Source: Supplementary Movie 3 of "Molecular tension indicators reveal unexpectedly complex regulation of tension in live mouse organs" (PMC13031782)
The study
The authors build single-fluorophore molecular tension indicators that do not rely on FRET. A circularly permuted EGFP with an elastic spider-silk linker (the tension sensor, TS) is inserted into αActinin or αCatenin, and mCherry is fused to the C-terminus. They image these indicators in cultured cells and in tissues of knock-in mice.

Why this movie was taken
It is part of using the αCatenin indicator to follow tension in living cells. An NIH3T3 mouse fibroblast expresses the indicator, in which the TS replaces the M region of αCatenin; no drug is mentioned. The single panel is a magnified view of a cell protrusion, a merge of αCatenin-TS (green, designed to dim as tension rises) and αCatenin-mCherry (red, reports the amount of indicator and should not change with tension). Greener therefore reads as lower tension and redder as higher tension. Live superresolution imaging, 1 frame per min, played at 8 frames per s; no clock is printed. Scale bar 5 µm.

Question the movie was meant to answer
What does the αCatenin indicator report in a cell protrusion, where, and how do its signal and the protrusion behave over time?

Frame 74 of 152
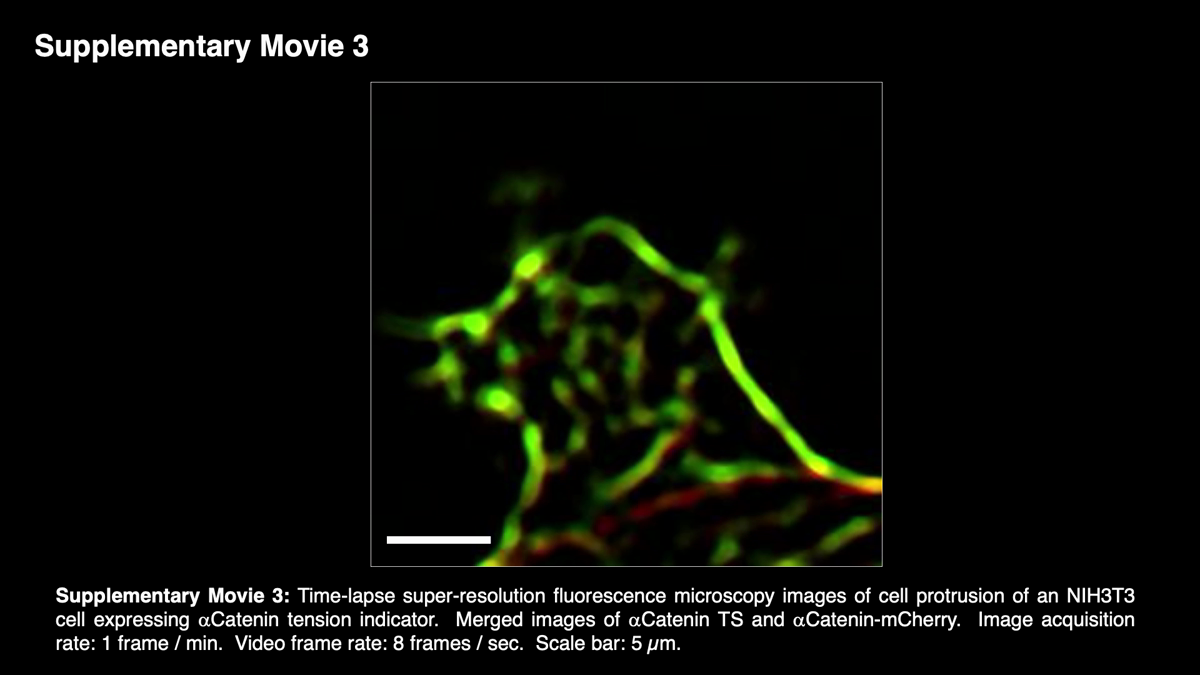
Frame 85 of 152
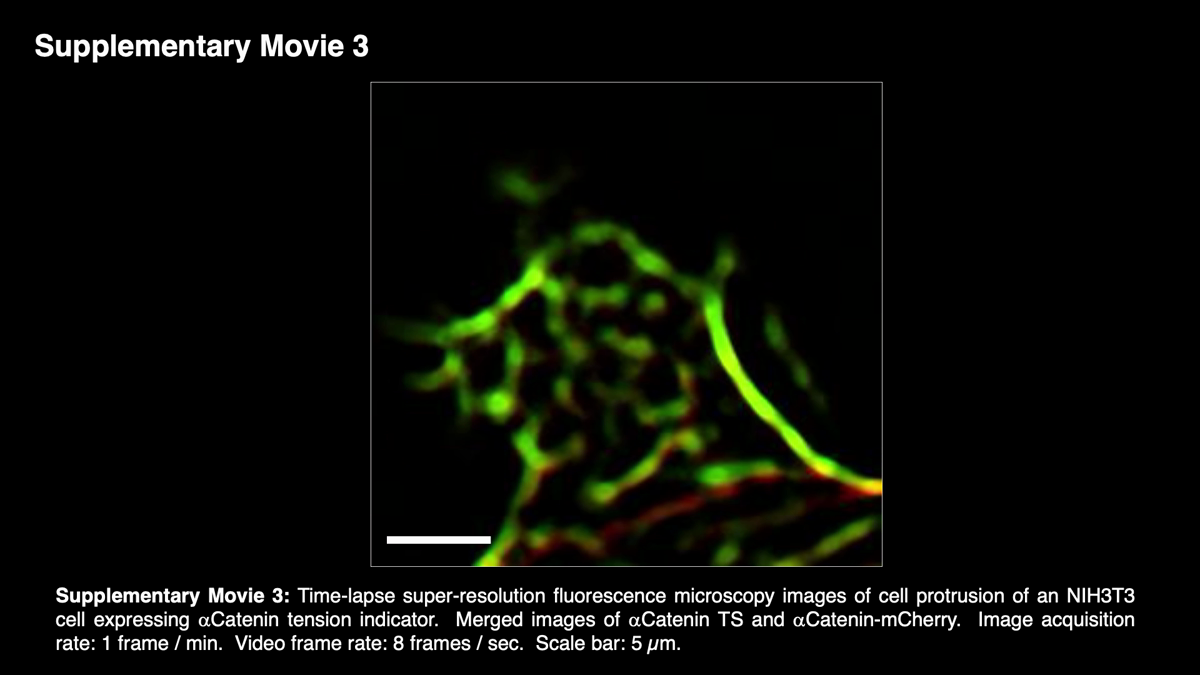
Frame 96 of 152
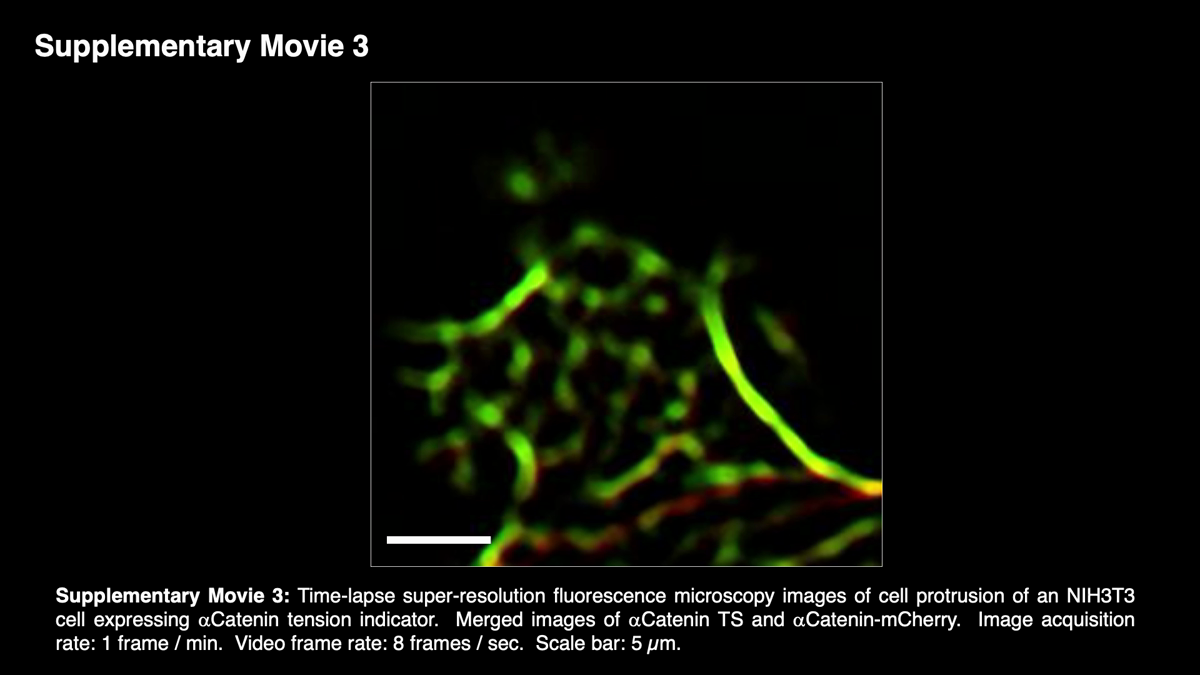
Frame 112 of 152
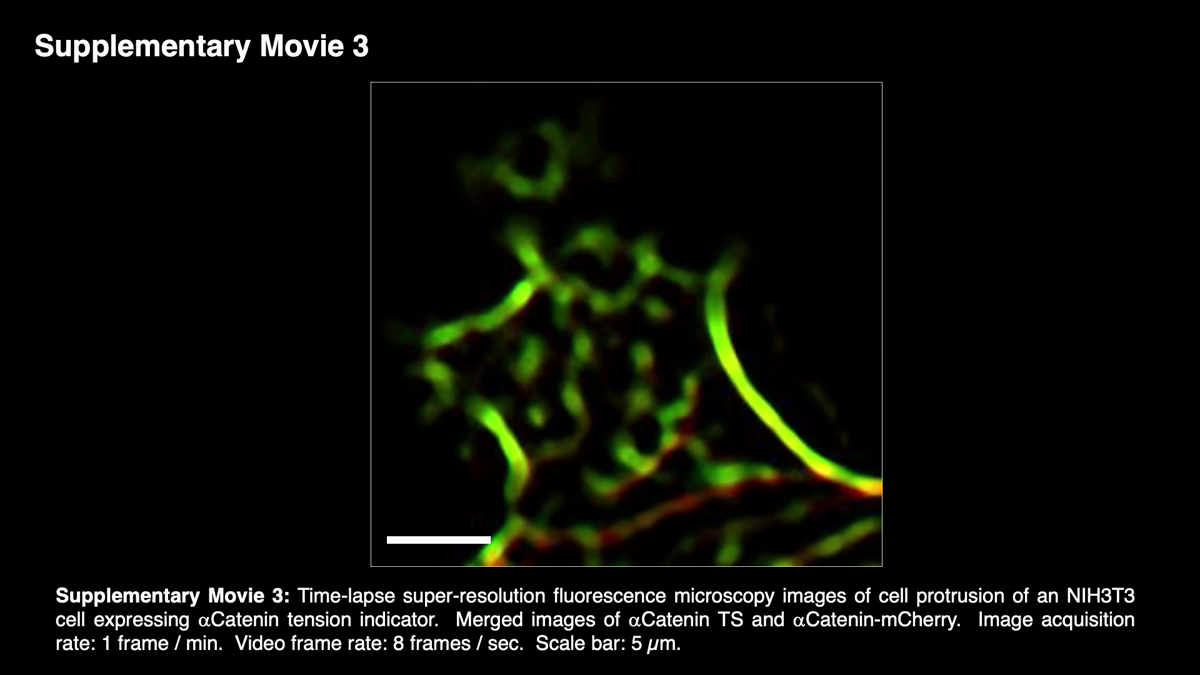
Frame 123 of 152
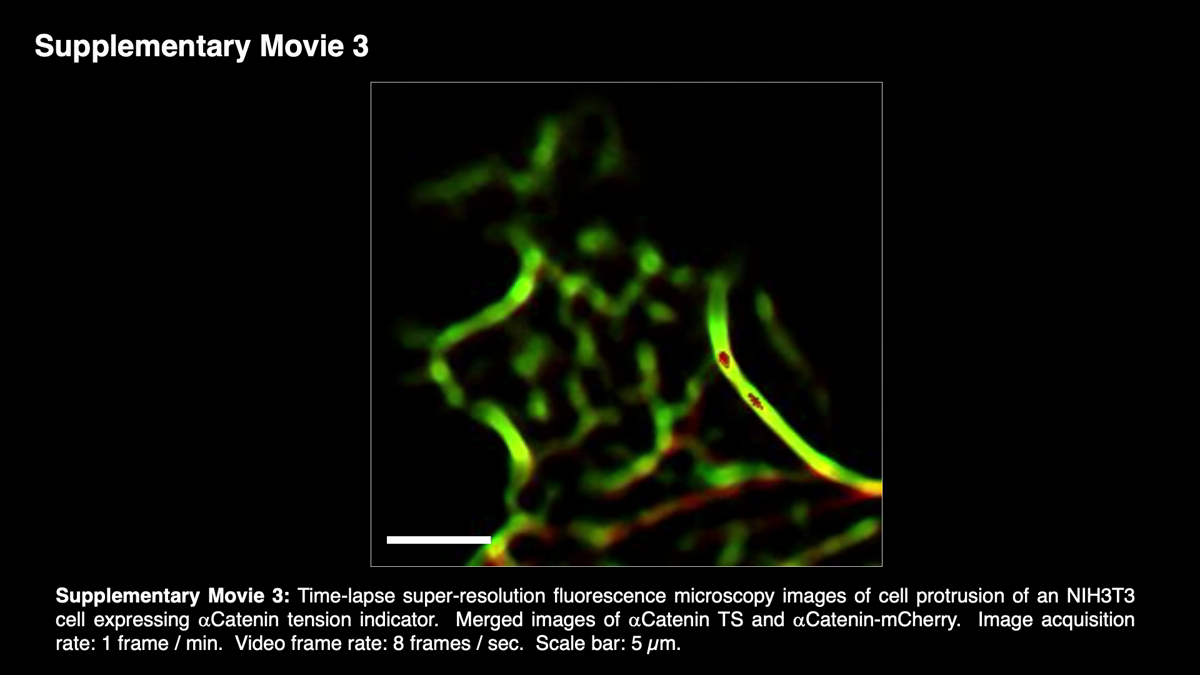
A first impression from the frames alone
Separate edges become concave arcs over overlapping periods, giving a star-shaped frame that reads as low tension. Frames: the long strut, the outer-node strand and the lower flank strut change from irregular, broken pieces to smooth, thick, inward-curved lines ending at corners, while the interior keeps remodelling. Known: in adherent cells, concave edges between anchors commonly carry line tension balanced against inward cortical pull. The arcs nevertheless stay TS-rich. Inference: the arcs bear load but αCatenin is not in series with it, or load per αCatenin is low because many molecules share it. That would be a limit or a property of the probe worth knowing.

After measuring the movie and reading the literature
One cell edge strand bows inward, stays greener
In one mouse fibroblast, one side strand of a protrusion brightens and bows inward by about half a micrometre while an α-catenin tension probe stays greener there (low-tension colour) than on a nearby cable; the colour is partly clipped, and the load on the strand was never measured.

First, the limits. Progressive bowing was measured on one of three named arcs, in one cell and one movie. The tests that would settle the interpretation (unsaturated raw ratios, actin, myosin and adhesion labels, cutting the strand) cannot be run here.

Fibroblast edges that hang between attachments often curve inward as actin arcs. The first reader saw several form around this protrusion, stay green on the αCatenin probe, and suggested that the probe misses or dilutes the load.

The long strut does bow. Between frames 70 and 127, about 15 minutes, its middle moves inward about 0.5 µm while the strand shifts little at rows near its two ends; the bow grows from 0.39 to 0.89 µm, with a dip on the way. Two other fits give the same direction. I cannot say that its anchors were fixed, because I placed the trace ends by hand. Nor was it first a broken piece: it was a continuous concave line at the start, straightened, then bowed again to a similar radius. The upper flank becomes continuous around frames 70-78 and shows no trend in bow afterwards; the lower flank looks like a smooth arc late on but my trace cannot time it. Frames after 127 repeat one image.

The colour is less special than claimed. The arcs read about as green as the interior mesh, and the cable beneath is redder, although my pixel gates widen that gap. Movie 4's straight margin also has a low ratio, so the probe is not silent on cables in general. Against a simple 'stays green', the strut's displayed ratio fell from 1.85 to 1.37 in its flanks and fell as the bow grew. Most of its axis is green-clipped and its core holds inverted patches, so I do not trust that fall, but I cannot exclude a real rise in tension.

Mechanics does not force a conflict. For such arcs radius is line tension over cortical tension, typically about 10 µm. A tighter arc may mean less line tension or more inward pull. Both causes are untested, as is load sharing by a probe that lacks the M region.

The paper already plots this strut: Fig. 3H puts the arrow on it, and Fig. 3I shows a high distal ratio, stable or slightly rising. It reports less αCatenin tension in protrusions. I did not find the bowing described. The authors' later protocol says reconstructed ratios need checking against conventional images.

The nearest paper I opened on arcs is PMC8391736. What is left is one strand, in one cell, that bowed while reading greener than a nearby cable. I judge it an ordinary edge arc seen with a new probe.

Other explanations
(a) Arc loaded but αCatenin not in series, or load shared by many molecules (first reader), about 15%. For: M region removed, no neighbouring cell, strut mCherry more than doubles over the movie (78 to about 175-185). Against: same probe has a low ratio on the cable and the straight margin. Deciding test (recoil, labels) not available.
(b) Display or reconstruction sets the strut colour, about 15%. For: green clipping, dark patches in the core, SRRF; protocol says SRRF ratios need agreement with conventional images. Against: the less clipped upper flank is equally green, and published Fig. 3I is warm distally, though it too is from SRRF images.
(c) αCatenin tension really rises on the strut as it bows, about 10%. For: flank ratio falls 1.85 to 1.37 and falls with sagitta, rho -0.80 from frame 70, -0.79 over all frames. Against: ratio follows red peak more closely (rho -0.93), green is clipped, chroma smear is possible (inference, untested), and Fig. 3I shows no cooling distally.
(d) Drift, focus or moving ends make the bow: not excluded for the ends, which were not tracked; whole-frame drift is unlikely because rows 205 and 330 moved at most 4 px while the middle moved 11 px.

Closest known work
PMC13031782 (source; opened): same strut, ratio over time in Fig. 3I; no arc geometry found.
PMC8391736 (opened at passages; nearest for the arcs): invaginated circular actin arcs with NM II along them, R = λ/σ, R about 10 µm. Same: arcs of this size. Differs: U2OS on micropatterns, no αCatenin tension probe, and the passages read analyse many arcs' shapes rather than one strand bowing over time.
What is left as new: only that one strand bowed while its αCatenin ratio stayed above that of a nearby cable, in one cell.
PMC13652716 (opened at passages): protocol for these probes; relative ratios, no absolute force map, no saturated pixels.
PMC10695988 (opened at passages): F-actin-embedded tension sensor; different probe and question.
PMC10482382 and PMC4352062 (abstracts only): actin cables at concave fronts; different tension among actin bundles.

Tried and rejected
Chord constancy as proof of fixed ends: withdrawn, endpoints were hand-placed. Strut changing from broken to smooth: rejected as stated. Lower-flank sagitta trend: rejected, endpoints switched. Late yellowing as rising tension: not accepted but not excluded. Arcs specially low in tension: rejected, interior mesh is similar. Bleaching: summed green and red do not decline. Other ratio changes that complicate a local reading: G/R at the strut's base rose 0.8 to 1.23 and in the interior 1.6 to 1.8. Fig. 3I could not be digitised. First call failed on an import. Searches 26, 27, 31, 33, 34: apart from PMC8391736 (from 33) no closer match; open PMC only.

